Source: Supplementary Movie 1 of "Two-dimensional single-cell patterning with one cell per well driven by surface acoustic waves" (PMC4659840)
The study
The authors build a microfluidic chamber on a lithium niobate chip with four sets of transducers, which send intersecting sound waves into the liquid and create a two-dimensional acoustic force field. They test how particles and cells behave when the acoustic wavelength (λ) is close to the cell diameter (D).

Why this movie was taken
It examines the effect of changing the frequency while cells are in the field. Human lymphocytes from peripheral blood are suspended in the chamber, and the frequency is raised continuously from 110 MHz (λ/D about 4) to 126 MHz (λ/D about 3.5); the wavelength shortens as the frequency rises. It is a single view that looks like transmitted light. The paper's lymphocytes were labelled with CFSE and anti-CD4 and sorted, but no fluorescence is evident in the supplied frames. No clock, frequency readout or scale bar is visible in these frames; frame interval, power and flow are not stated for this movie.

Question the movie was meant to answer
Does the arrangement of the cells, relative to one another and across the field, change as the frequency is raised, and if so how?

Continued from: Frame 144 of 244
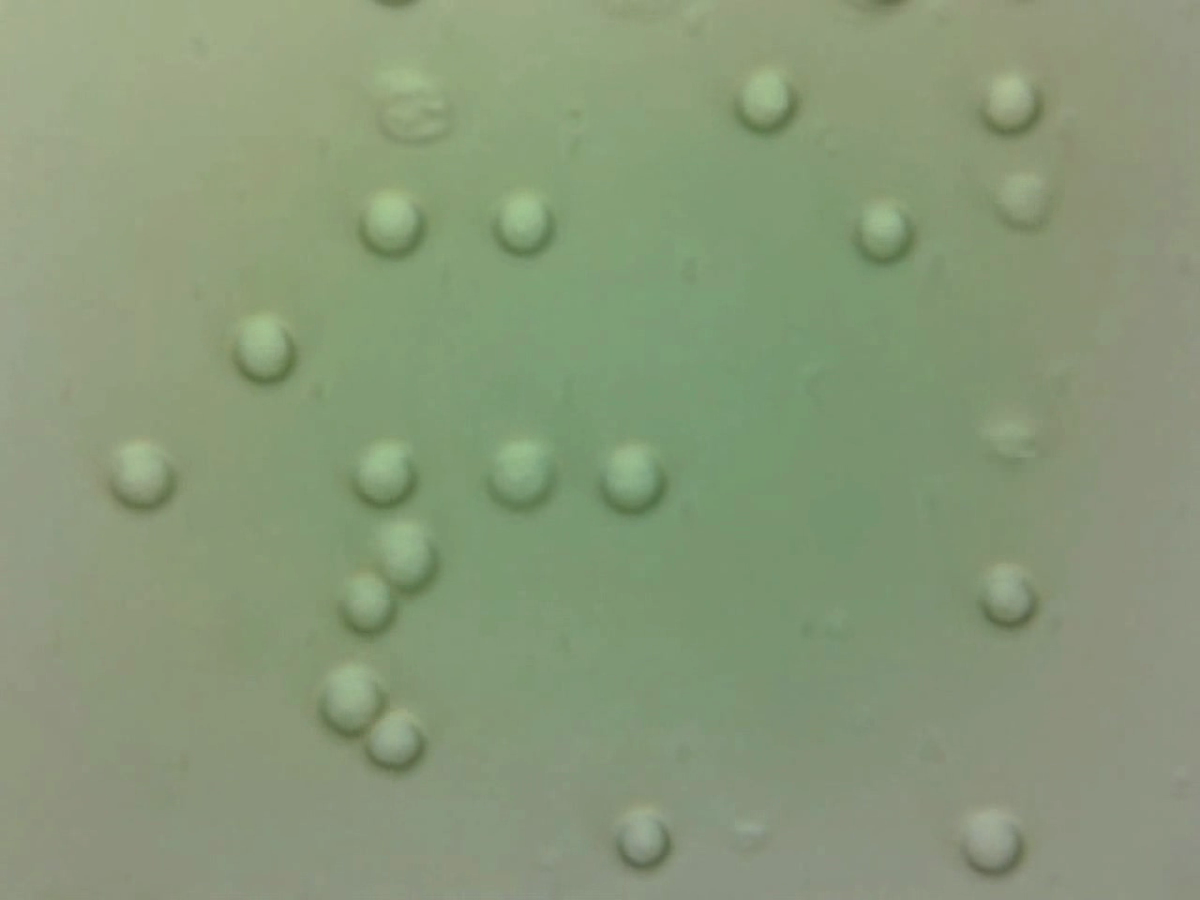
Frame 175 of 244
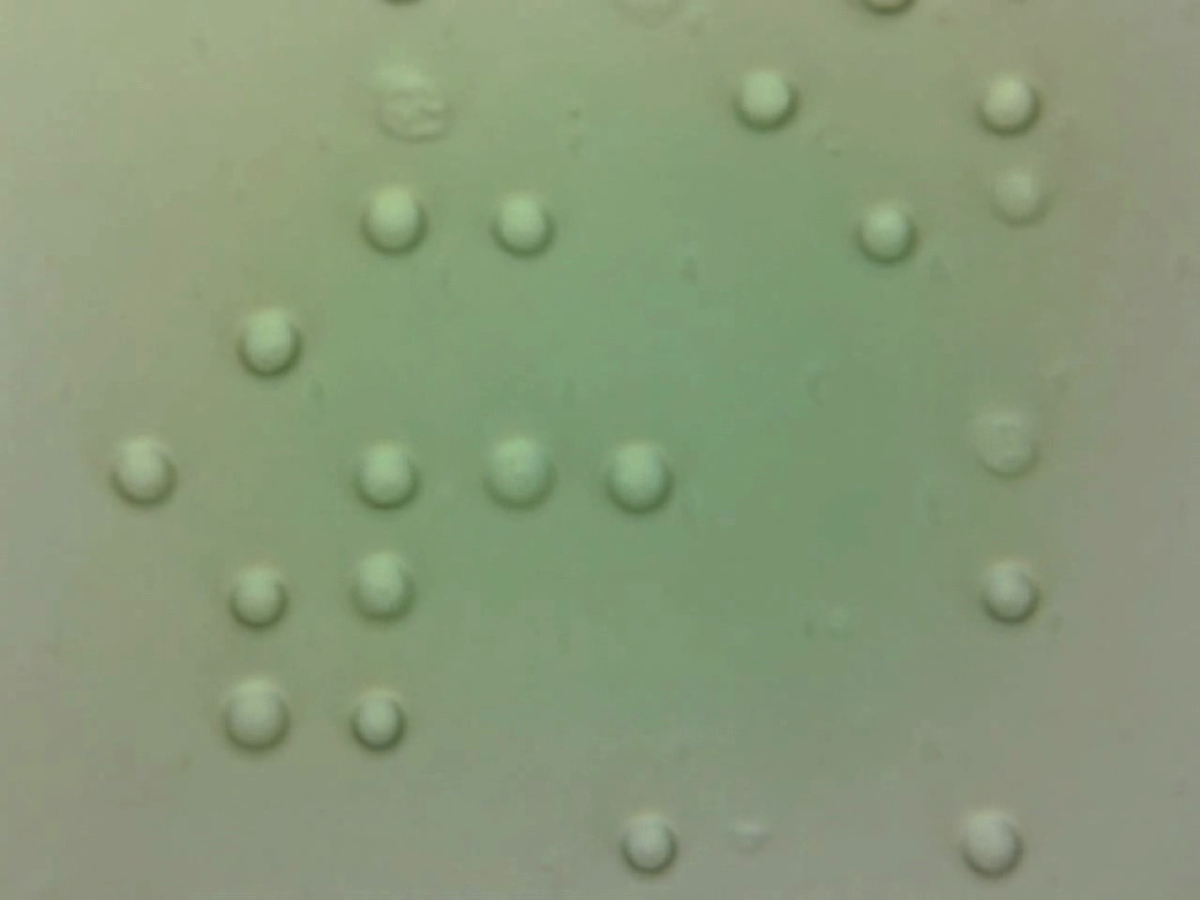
Both lymphocyte doublets come apart in quick succession early in the interval, and all four cells now hold separate sites, as if the shrinking traps can no longer hold two cells. The lower pair parts first, within a single frame; the upper pair meanwhile swings level, its cells still almost touching, and separates about two frames later. From each pair, the partner that had tilted outward jumps about 1.6 to 1.8 diameters into the empty neighbouring column, away from the first hop's side; the other settles about half a diameter toward its own column. Single cells nearby barely move, arguing against a bulk flow pulse. The order fits the lower pair triggering the upper, but a shared threshold reached at slightly different moments would look the same.

The clean separation rules out strong adhesion between partners. My view that tilting helped each pair fit its trap was incomplete: the two-two state was a step toward eviction.

Afterward the four cells stay put, so one per site is stable. The mid-field neighbours also space out slightly, and most intact cells now fit rows and columns about two diameters apart. The grainy lymphocyte quickly becomes clearer again, probably at a new height, but sits about 0.4 diameter off its row, consistent with weak trapping.

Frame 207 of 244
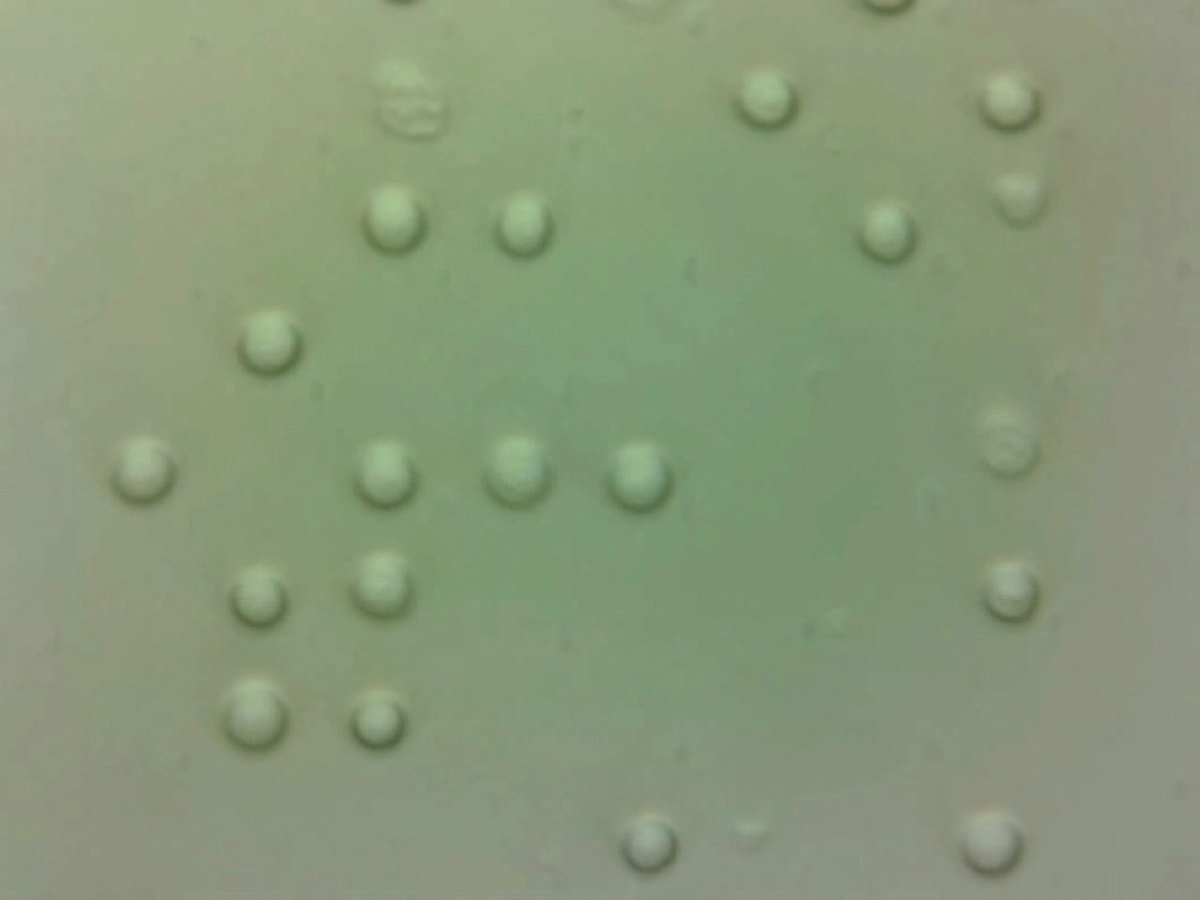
The one-cell-per-trap arrangement proves stable: every intact lymphocyte keeps its site, none touch, and the four cells freed from the doublets neither re-pair nor hop again. Each now probably sits in its own force minimum, with too little attraction between neighbours to pull it out. Column spacing is also essentially unchanged, although a steady sweep should have narrowed the pattern across the field by roughly a quarter of a cell diameter. The frequency was therefore probably held or changing very slowly here, so this interval tests the arrangement's persistence more than further shrinkage.

Only poorly held cells stir. The faint lymphocyte sitting between rows, probably the grainy cell's former companion, swings sideways about 0.2 diameter and returns, while its outline goes from round to teardrop, most likely by turning. The grainy cell's texture changes with little displacement, so it is probably rotating or shifting height. Weak acoustic response could leave both exposed to local streaming.

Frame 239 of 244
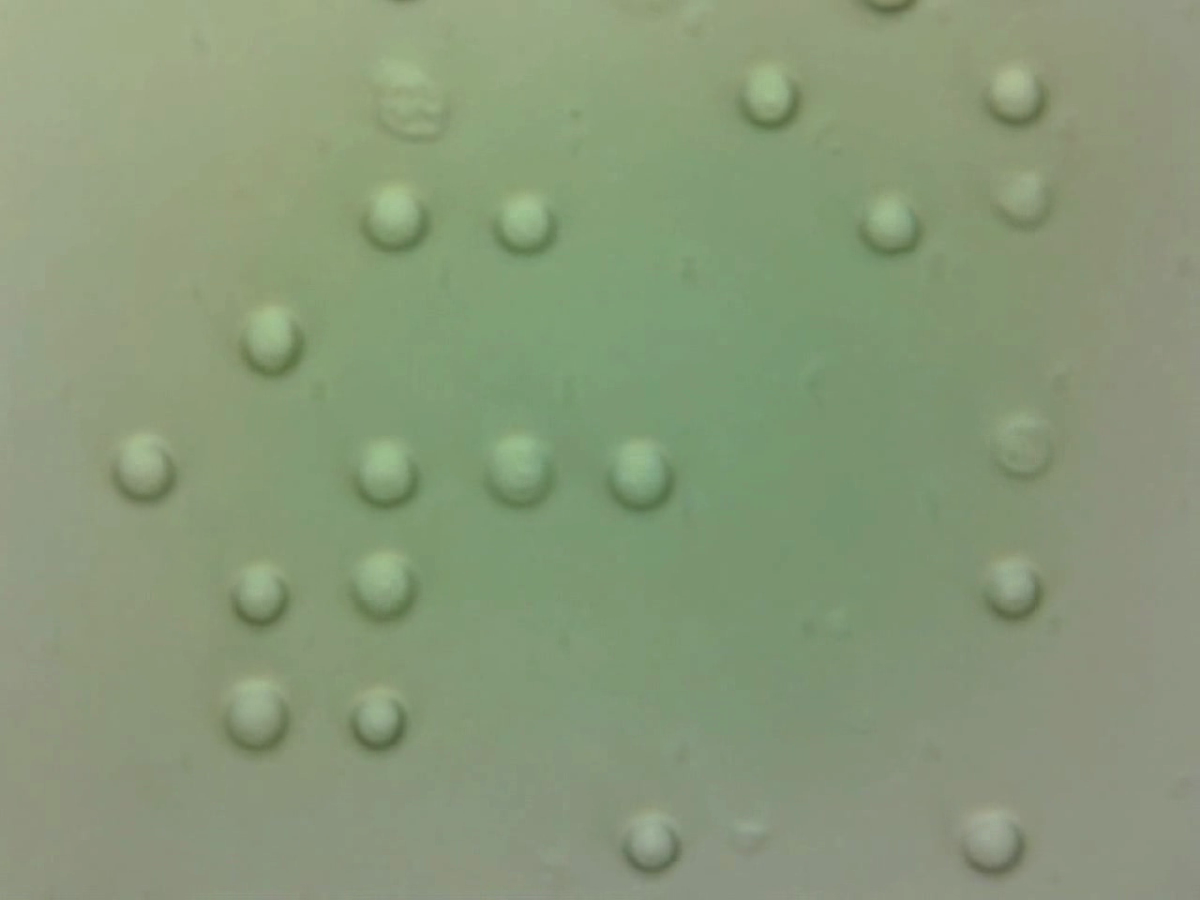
The sorted arrangement persists near the end of the sweep: intact lymphocytes still occupy one site each, with no new contacts or hops, so single occupancy is probably a stable force balance rather than a passing stage. Rows and columns remain about two diameters apart. Most cells shift by under 0.05 diameter, and two upper cells on the first hop's side edge outward by 0.1 to 0.15. With no further contraction visible, the frequency was probably nearly constant.

The weakly held cells remain the exception. Late in the interval the grainy lymphocyte slips outward by about a quarter diameter, and its outline looks rounder, probably from turning or a height change. Its likely former companion alternates between round and teardrop outlines while staying near its place; this reversal favours rotation of an irregular cell over rounding up. Local streaming could turn both. Compared with the start, touching groups have given way to separate cells on a sparse, partly filled lattice, as expected if shrinking traps evict a second occupant, though the frames do not report the frequency.

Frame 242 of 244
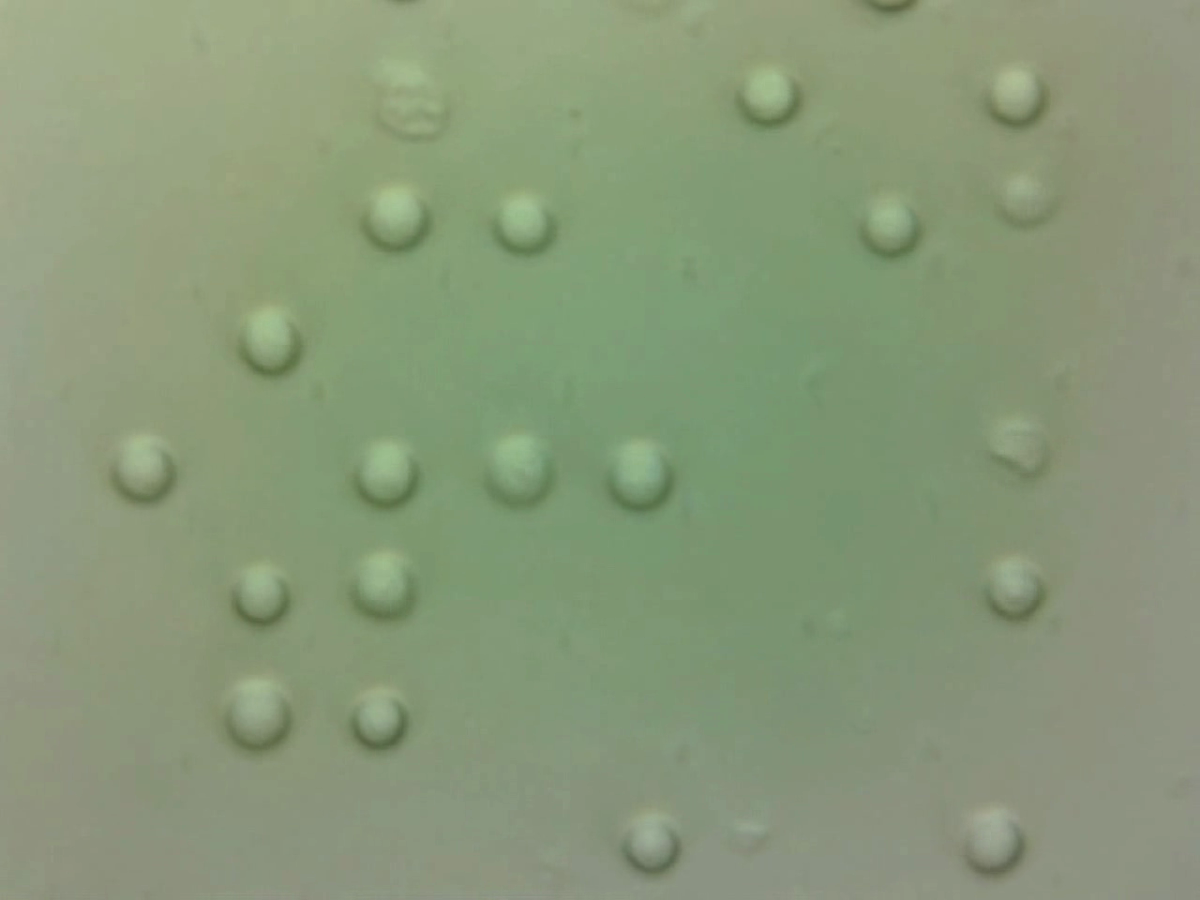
The acoustic lattice holds the intact lymphocytes in place, one per site. None shifts by more than a few hundredths of a diameter or makes a new contact, so single occupancy lasts to the last images of the movie.

The grainy lymphocyte is held in place but not in orientation. It stays round at first, then quickly shows a wedge-shaped, notched outline while its centre moves only about a tenth of a diameter, so its outward slip is not continuing. This favours turning over height change as the reason it looked rounder before: it is probably a collapsed, flattened cell now seen from another side, although fresh collapse of a dying cell could look the same. Its likely former companion turns from teardrop to round early on and stays that way.

Streaming or acoustic torque on an irregular body could rotate both. The smooth, nearly spherical cells might also spin, but their outlines would not reveal it.

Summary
Human lymphocytes behave here as passive bodies, positioned by acoustic traps, by forces between neighbouring cells and possibly by streaming. At frame 1 the well-separated cells already lie on one square lattice with sites about two diameters apart, but some cells touch in a pair and a trio. The lattice then closes up by about 5–7%, along the rows mainly by frame 120 and along the columns by about frame 145, with no further contraction to frame 242. A steady sweep over the full stated range would predict about 11–13%, so the exact frequency in each frame is uncertain. Cells far from the first hop move inward; those near it hardly move at first and later edge outward, so the fixed point lies toward that side or drift is added.

Touching cells rearrange in steps. The trio loosens by frame 85. One cell leaves the pair by frame 120, making two stacked doublets, which tilt by frame 137 and part from each other by frame 144. The lower doublet splits at frame 145 and the upper by frame 147, one partner from each jumping into an empty neighbouring column. The intact cells then hold single sites through frame 242.

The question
Yes. As the sweep proceeds, the lattice spacing shrinks slightly and touching groups give way to single intact cells, one per site. Frame 1 shows the pair and trio among cells already on the lattice; frames 137–144 show the doublets turning and separating; frame 175 shows one cell per site; frame 242 shows that this persists.

The movie answers clearly that the arrangement changes and how, but only partly that frequency causes it. No readout ties events to frequency, power could have varied unseen, and there is no reverse sweep or constant-frequency control. The final doublet splits came as visible contraction ended, so a threshold, a delay or another changing force remains possible. In the paper's Movie 2, held at 126 MHz with flow, most sites hold one cell at a similar spacing, but one touching or overlapping pair persists for hundreds of frames. Double occupancy is therefore not strictly forbidden at the final frequency. Few cells shared sites here, so the evidence rests on few separations.

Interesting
The pale, grainy cells and one faint small cell respond differently from intact ones. Two hopped and ended about 0.4 diameter off their rows, both displaced the same way, while another drifted outward against its neighbours yet ended near a lattice site. Membrane damage may reduce their acoustic contrast. I am moderately confident; a viability dye, compressibility measurements and deliberately permeabilised cells would test it.

Irregular cells seem to turn in place throughout: the small faint cell alternates between round and teardrop outlines, and the grainy cell's texture keeps changing until it becomes wedge-shaped at the end. Streaming or acoustic torque could rotate them, though shape change is possible. I am fairly confident for the small cell, less so for the grainy one. Faster three-dimensional imaging of surface-marked cells, with tracer beads, would separate these.

Both doublets split within a few frames, the lower first, and in the same direction. This could mean one pair triggering the other, a shared threshold, or a sideways bias in the field. The event is clear, its cause a guess. Repeated sweeps up and down, with isolated and stacked doublets of measured cell size, would test it. Clean separation also suggests weak adhesion; activated lymphocytes would be a useful comparison.

